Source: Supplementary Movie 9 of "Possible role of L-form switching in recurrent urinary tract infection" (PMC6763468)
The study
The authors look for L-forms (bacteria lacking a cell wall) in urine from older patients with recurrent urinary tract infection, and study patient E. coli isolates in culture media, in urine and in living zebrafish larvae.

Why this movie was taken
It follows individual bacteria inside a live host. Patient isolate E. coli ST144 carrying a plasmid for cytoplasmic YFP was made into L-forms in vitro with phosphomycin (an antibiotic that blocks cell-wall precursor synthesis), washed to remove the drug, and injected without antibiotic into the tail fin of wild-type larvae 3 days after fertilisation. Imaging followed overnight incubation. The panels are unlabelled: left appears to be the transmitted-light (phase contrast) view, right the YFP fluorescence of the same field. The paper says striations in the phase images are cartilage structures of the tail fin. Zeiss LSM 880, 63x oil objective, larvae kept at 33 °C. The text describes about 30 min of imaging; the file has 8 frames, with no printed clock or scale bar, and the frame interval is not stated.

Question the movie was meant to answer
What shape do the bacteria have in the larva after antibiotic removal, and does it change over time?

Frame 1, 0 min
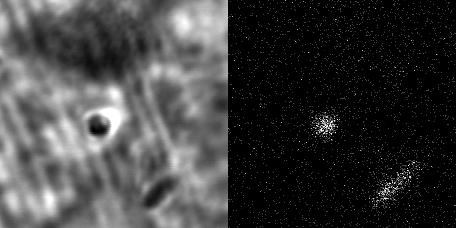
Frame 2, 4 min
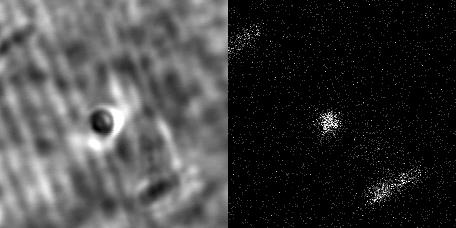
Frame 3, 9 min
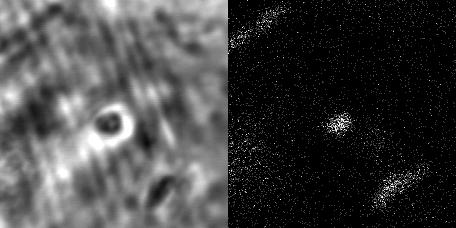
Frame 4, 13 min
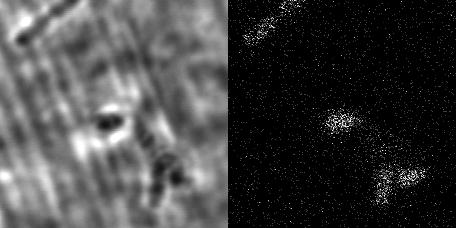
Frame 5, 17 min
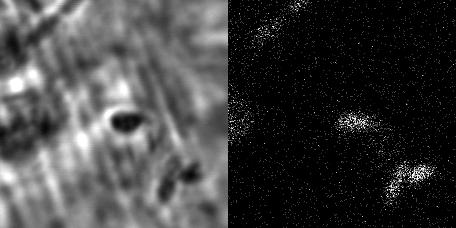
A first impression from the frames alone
An apparently round cell becomes a rod in under half an hour, with more projected size and YFP than reshaping alone would give. Seen: the bacterium is compact to frame 3, oval in frames 4-5, rod-like by frame 6 and clearly a rod in frames 7-8. It stays YFP-positive throughout. Inference: by eye, the final rod is about twice as long as the early body and only modestly narrower. If the early body were a true sphere, it would have gained substantial volume and surface area, not just changed shape. Either wall regrowth came with very rapid growth, or a pre-existing rod tipped from end-on into the plane. Established knowledge: cell-wall regeneration in L-forms made with this drug was reported on the scale of hours, so the speed favours at least some tipping. If real, this would be an unusually fast single-cell recovery inside a host.

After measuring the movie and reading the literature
Round bacterium becomes rod: recovery or tipping unresolved
One small round bacterium in a fish fin becomes a rod within about half an hour, but its gain in size is within what ordinary growth would give, and the film cannot tell whether it rebuilt its cell wall or was a short rod tipping into view.

No measurement in this movie separates a cell rebuilding its wall from a short rod tipping into view. The decisive tests, a z-stack and a wall label, do not exist here, and there is one cell.

What is seen: 1 of 1 round cell in the field becomes an oval and then a rod. Half-maximum YFP length goes from 17 to 45 px while width falls from 15.6 to 12.6 px. Background-subtracted YFP rises 66%, mostly in the last two intervals. Figure stamps imply about 5 min per frame, so roughly 35 min.

The first reader is right that projected size and YFP grow. The inference that a true sphere needs very rapid growth is not supported. Two rods in Movie 10, from another region of the same larva, double in about 40 min, matching two divisions in 80 min in the text. That predicts 1.83-fold over 35 min; a sphere in frame 1 becoming the final rod needs 2.1-fold (1.3-3.4). Only frames 3-8 exceed expectation, marginally (2.4, 1.58-3.49, against 1.54).

For tipping: the rods already present, the small round width relative to the larger drug-induced L-forms of Movie 8, the unbranched change, and one Movie 10 event, in which a drug-free rod is replaced by a round body looking like Movie 9 frame 1 and then by an oval, as a neighbour's YFP foreshortens and the tissue shifts and returns. Against: the early cell is about 20% wider than the final rod; modelled YFP sums fit a growing sphere slightly better than a tilted newborn rod (0.50-0.57 against 0.41-0.49; observed 0.60-0.73); no axial asymmetry marks a tilt; and the Movie 10 body is brighter than tipping predicts unless the flat rod was 1-1.5 um out of focus. Its identity is inferred, and real rounding beside a host cell remains possible. Some small Movie 8 round bodies also overlap the Movie 9 size ratio.

I therefore put tipping with growth and wall recovery with growth at about 45% each. A full-length rod that merely tips fits poorly.

The authors report this round-to-rod change as reversion. Speed is not a clear anomaly: they saw elongated cells from 40 min in vitro, and the 9 h after fosfomycin removal in PMC7991099 counts from washout. In vitro Movies 3 and 6, in sampled frames, revert through irregular forms. What remains is a caution about this one movie. The paper's 20 h rods and colony counts are separate evidence for reversion and are untouched.

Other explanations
Explanation 2 (45%): a genuine round L-form or spheroplast rebuilding its wall while growing normally (authors' reading). FOR: L-forms were injected after drug washing; early cell about 20% wider than the rod; sphere model fits YFP sum and peak slightly better; frame 1-8 volume ratio 2.1 (95% 1.3-3.4) agrees with ordinary growth, 1.83, so no very rapid growth is needed. AGAINST: round width only about 1.2 times rod width, versus about 1.5-1.9 for the larger Movie 8 L-forms, though smaller Movie 8 round bodies (12-15 px across, rods 11-12 px) overlap; the sampled in vitro reversions are branched or irregular, not one neat rod; frame 3-8 gain marginally too fast. Wall synthesis itself is untested.
Full-length rod tipping without growth (7%): with section sd 1-2 um the peak should be 2-3 times final (observed 1.2-1.6); with sd 0.5 um the sum should be 0.37 (observed 0.60).
Growth beyond the local rate (2%): not required for frames 1-8; the late 47% YFP rise in two steps is more jumpy than growth.
Different cell or artefact (1%): graded shape series and few-px motion, except one 15 px step at frames 4-5, where the field also shifts 6 px.

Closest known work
Nearest: PMC6763468 (opened), the source, which reports this same cell and change. Left as new: only the size-versus-growth accounting and the caution about orientation.
PMC7991099 (opened at passages): E. coli L-forms in microfluidics; rods at 9 h after fosfomycin removal, 6 h after penicillin. Same kind of reversion, in vitro; its clock starts at drug removal, Movie 9 after overnight incubation, so speeds are not comparable.
PMC10602287 (opened at passages): V. cholerae spheroplasts recover over several elongation and division rounds, often with branches; other species and inducer; a minority return by elongation without periplasmic engulfment.
PMC6463199, PMC11589767, PMC9603335, PMC12880740, PMC8599862: search listings only, not opened. No paper on end-on rods mistaken for L-forms in larvae was found in 7 searches.

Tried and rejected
YFP sum as volume: too variable with focus. Phase-threshold segmentation: unstable on halo and striations. Left/right YFP asymmetry as a tilt sign: none consistent. Whole-field drift correction: weak. Volume as discriminator: frames 1-8 do not discriminate, frames 3-8 marginal. Movie 10 as a clean tipping control: weakened, because brightness needs an unverified 1-1.5 um defocus. Movie 10 roundness census gave 3 of 30 body-frames below 1.35, but frames 4 and 7 have no such clear rod-to-round sequence, so only frame 15 is counted. First profile script failed. Search for end-on rods returned mostly unrelated papers. Needed and not possible here: 3D volume, wall label, more cells.

